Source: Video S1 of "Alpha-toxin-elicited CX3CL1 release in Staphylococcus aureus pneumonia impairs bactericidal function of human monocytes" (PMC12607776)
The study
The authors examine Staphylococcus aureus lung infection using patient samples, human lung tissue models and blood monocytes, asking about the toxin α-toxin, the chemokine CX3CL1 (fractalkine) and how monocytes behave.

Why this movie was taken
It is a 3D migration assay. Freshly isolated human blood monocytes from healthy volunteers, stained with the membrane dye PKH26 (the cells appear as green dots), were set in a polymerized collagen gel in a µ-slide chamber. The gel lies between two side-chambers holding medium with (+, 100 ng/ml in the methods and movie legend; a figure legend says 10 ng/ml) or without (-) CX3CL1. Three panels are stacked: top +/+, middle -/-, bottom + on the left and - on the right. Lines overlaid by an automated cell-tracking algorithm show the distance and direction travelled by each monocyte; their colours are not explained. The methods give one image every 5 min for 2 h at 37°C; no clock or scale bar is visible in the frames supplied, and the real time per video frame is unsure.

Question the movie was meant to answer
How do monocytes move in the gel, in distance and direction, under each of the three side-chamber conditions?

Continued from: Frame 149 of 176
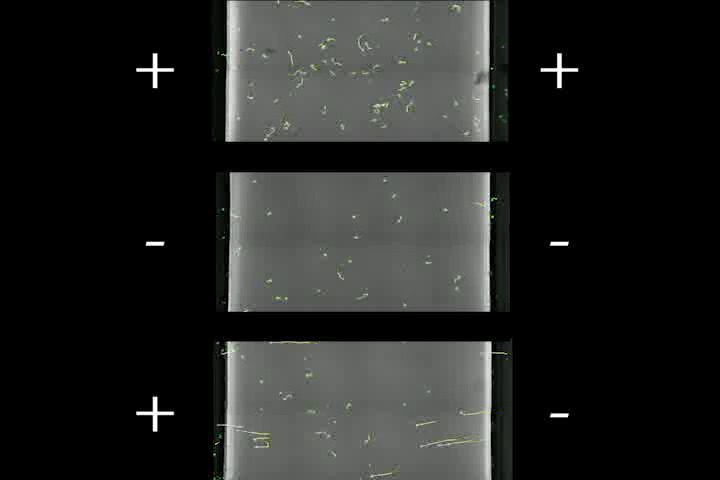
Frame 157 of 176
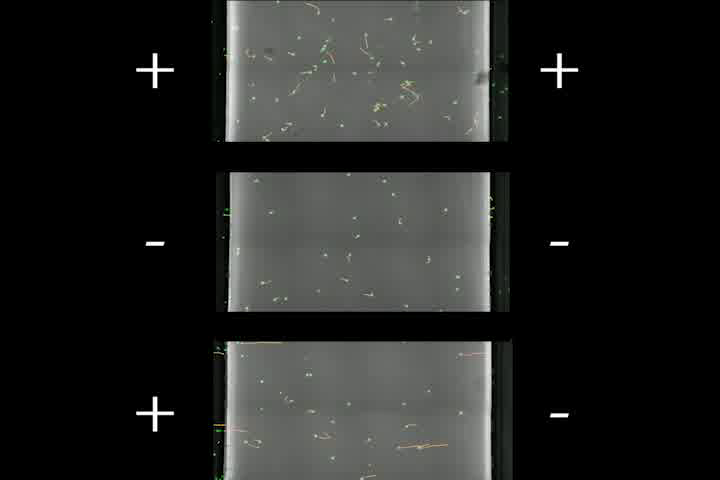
The late wave of monocytes is splitting up by pace while keeping its heading toward CX3CL1. In the +/- gel, the two parallel runners advance by similar distances, and the front one has overtaken the slower cell that was ahead of them. A newcomer has finished crossing from the chemokine-free chamber and is now inside the gel, but the one that entered before it has stopped and lost its recent track. Similar surroundings with different speeds again point to contractility or pore size as the limit, with the gradient setting direction.

Near the source, the follower passes into the CX3CL1 chamber and the runner along the gel edge reaches the border. The cell that made a U-turn gains ground toward the ligand, supporting recovery of its front. A mid-gel monocyte that had only wandered locally also makes a short advance.

Several +/+ monocytes make longer, bent tracks in mixed directions, and the arcing cell folds back across the axis. The few mobile -/- cells still move only briefly, without a shared heading.

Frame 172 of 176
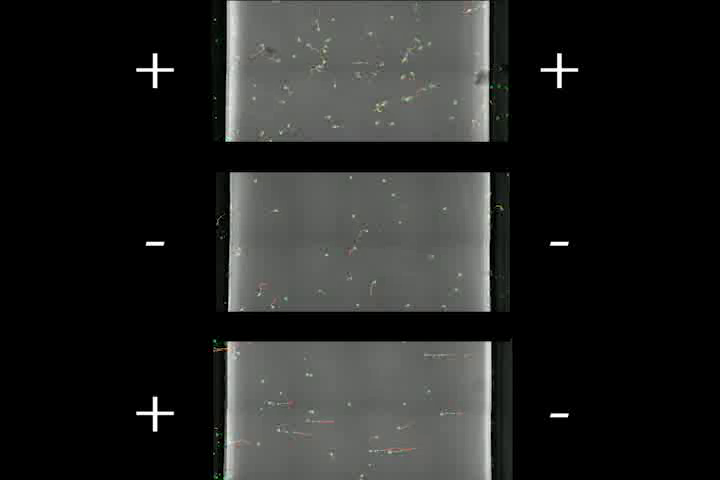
CX3CL1 still orients both late arrivals and mid-gel monocytes, and several slow cells regain their pace. In the +/- gel, the two parallel runners advance together, the newcomer from the chemokine-free chamber makes a long straight run, and the cell near that border that had stopped sets off again toward the ligand. I should therefore call its stop a pause, as expected if a front weakens and re-forms under a cue that is still present. Mid-gel, a cell with only a curved, local path now runs nearly straight, with two others on similar headings. Near the source, the cell that had made a U-turn reaches the border. Scattered neighbours stay put, again arguing against drift.

The -/- monocytes become somewhat more active, but their short, often hooked moves go in mixed directions, several across the axis. In +/+, longer paths give way mostly to short, bent ones. Both patterns fit spontaneous polarity; only the one-sided gradient gives a shared heading, presumably through CX3CR1.

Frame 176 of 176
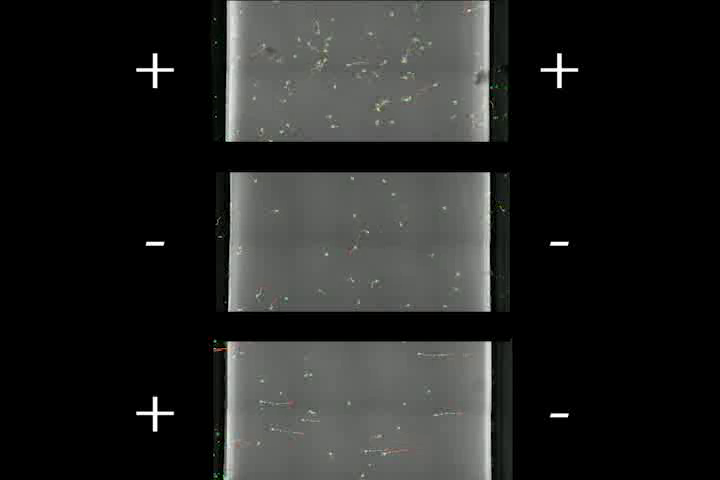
CX3CL1 is still steering monocytes when the movie ends, so neither the gradient nor the cells' ability to read it has evidently run out. In this last short step, the late parallel pair, the newcomer along the gel edge, the re-started cell near the chemokine-free border and two runners nearer the source all gain ground toward the ligand. A third runner beside those two advances less, another has stalled, and scattered neighbours stay put.

The +/+ monocytes mostly shift locally, one hooking away from its straight track, and the -/- cells make small moves in mixed directions.

Across the movie, monocytes crawl without added chemokine, but only one-sided CX3CL1 gives many of them a shared, persistent heading. That supports chemotaxis in a responsive fraction, perhaps the cells richest in CX3CR1. Chemokinesis in +/+ remains unsettled, and without receptor blockade or subset markers, CX3CR1's role here is inferred.

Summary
Human blood monocytes crawl through collagen by polarising spontaneously, and a one-sided CX3CL1 supply appears to give many of them a common direction. The 176 video frames hold only 59 different pictures. At the stated 5 min interval that is nearly 5 h, not 2 h; squeezed into 2 h it would be one picture about every 2 min. Elapsed times are therefore uncertain. The steady runners cross about 3% of the gel width per picture. If the gel is the usual 1 mm wide (an assumption), this is roughly 6 µm/min at 5 min spacing and about 15 at 2 min. The slower value is closer to the mean of about 4 µm/min reported for human monocytes in collagen (PMC4848558).

At frame 1 the cells are scattered. By frame 7 some move in all three gels, so added chemokine is not required. By frame 19 a +/- subset heads toward CX3CL1, and by frame 49 several cells reach or cross that border. Around frames 85–97 two runners detour and resume their heading. From about frame 121 new cells set off near the chemokine-free border, and runs continue to frame 176. Many neighbours hardly move, and some arrivals halt at the inner gel edge, at least for a time.

The +/+ monocytes are most active early, fall quiet, then make some longer bent paths again, and -/- cells, after an early burst, make brief, mixed moves. Receptor signalling, probably through CX3CR1, may keep renewing the front on the ligand side.

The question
The movie answers direction clearly, and distance only partly. Counting moves of more than about 4% of the gel width between successive stretches of the movie, roughly 60 of 71 in +/- go toward CX3CL1 and 6 away. In +/+ they split about 20, 25 and 21 between the two sides and across, and in -/- about 9, 11 and 8. Runs also look straighter in +/- (frames 49, 95, 133 and 176). This pattern supports chemotaxis in a responsive fraction.

Typical step length differs little between gels: early on, cells in all three move about equally far per picture. CX3CL1 therefore changes heading and persistence more than overall movement, and chemokinesis is unresolved. Cell numbers differ, older track segments vanish, no scale is shown, and the counts come from an approximate tracking. The few early -/- movers mostly went the same way, so a small group can share a heading without added chemokine. Only one gel per condition is seen, without a swapped-side control. Stationary neighbours argue against gel drift, but not fully against flow carrying loosely held cells.

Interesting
1. Neighbouring monocytes respond differently: runners pass nearly still cells throughout the +/- gel. This could reflect CX3CR1 level, monocyte subset or local pores. In other work CX3CL1 raised migration of CD16-positive but not CD16-negative monocytes (PMC9437287), which fits, but the cause here is not shown. Timing matters too, since the partner of one early runner set off only a few pictures later. Sorting CD16-positive and CD16-negative cells, or staining CX3CR1 after tracking, with receptor blockade, would test it.

2. Two +/- runners made almost the same sidestep at the same place and then resumed their course (frames 85–97). A faint monocyte and a pair that never move lie beside the turn, so the runners may have steered round them or round dense collagen there. I am confident of the shared detour and the stationary cells, but the obstacle is a guess. Reflection imaging of fibres during tracking, and moving the CX3CL1 source mid-run, would separate matrix from chemical guidance.

3. Monocytes kept joining late, including from the chemokine-free side (frames 121–172). The gradient may have taken time to reach them: in one type of µ-slide chemotaxis chamber, even a small dye needed about 8–12 h to reach a steady gradient (PMC3118187). Fronts may also stabilise at different times in different cells. Late starts are visible; the reason is uncertain. A fluorescent tracer of similar size, tracer beads to detect flow, and gels with pre-established gradients would help.

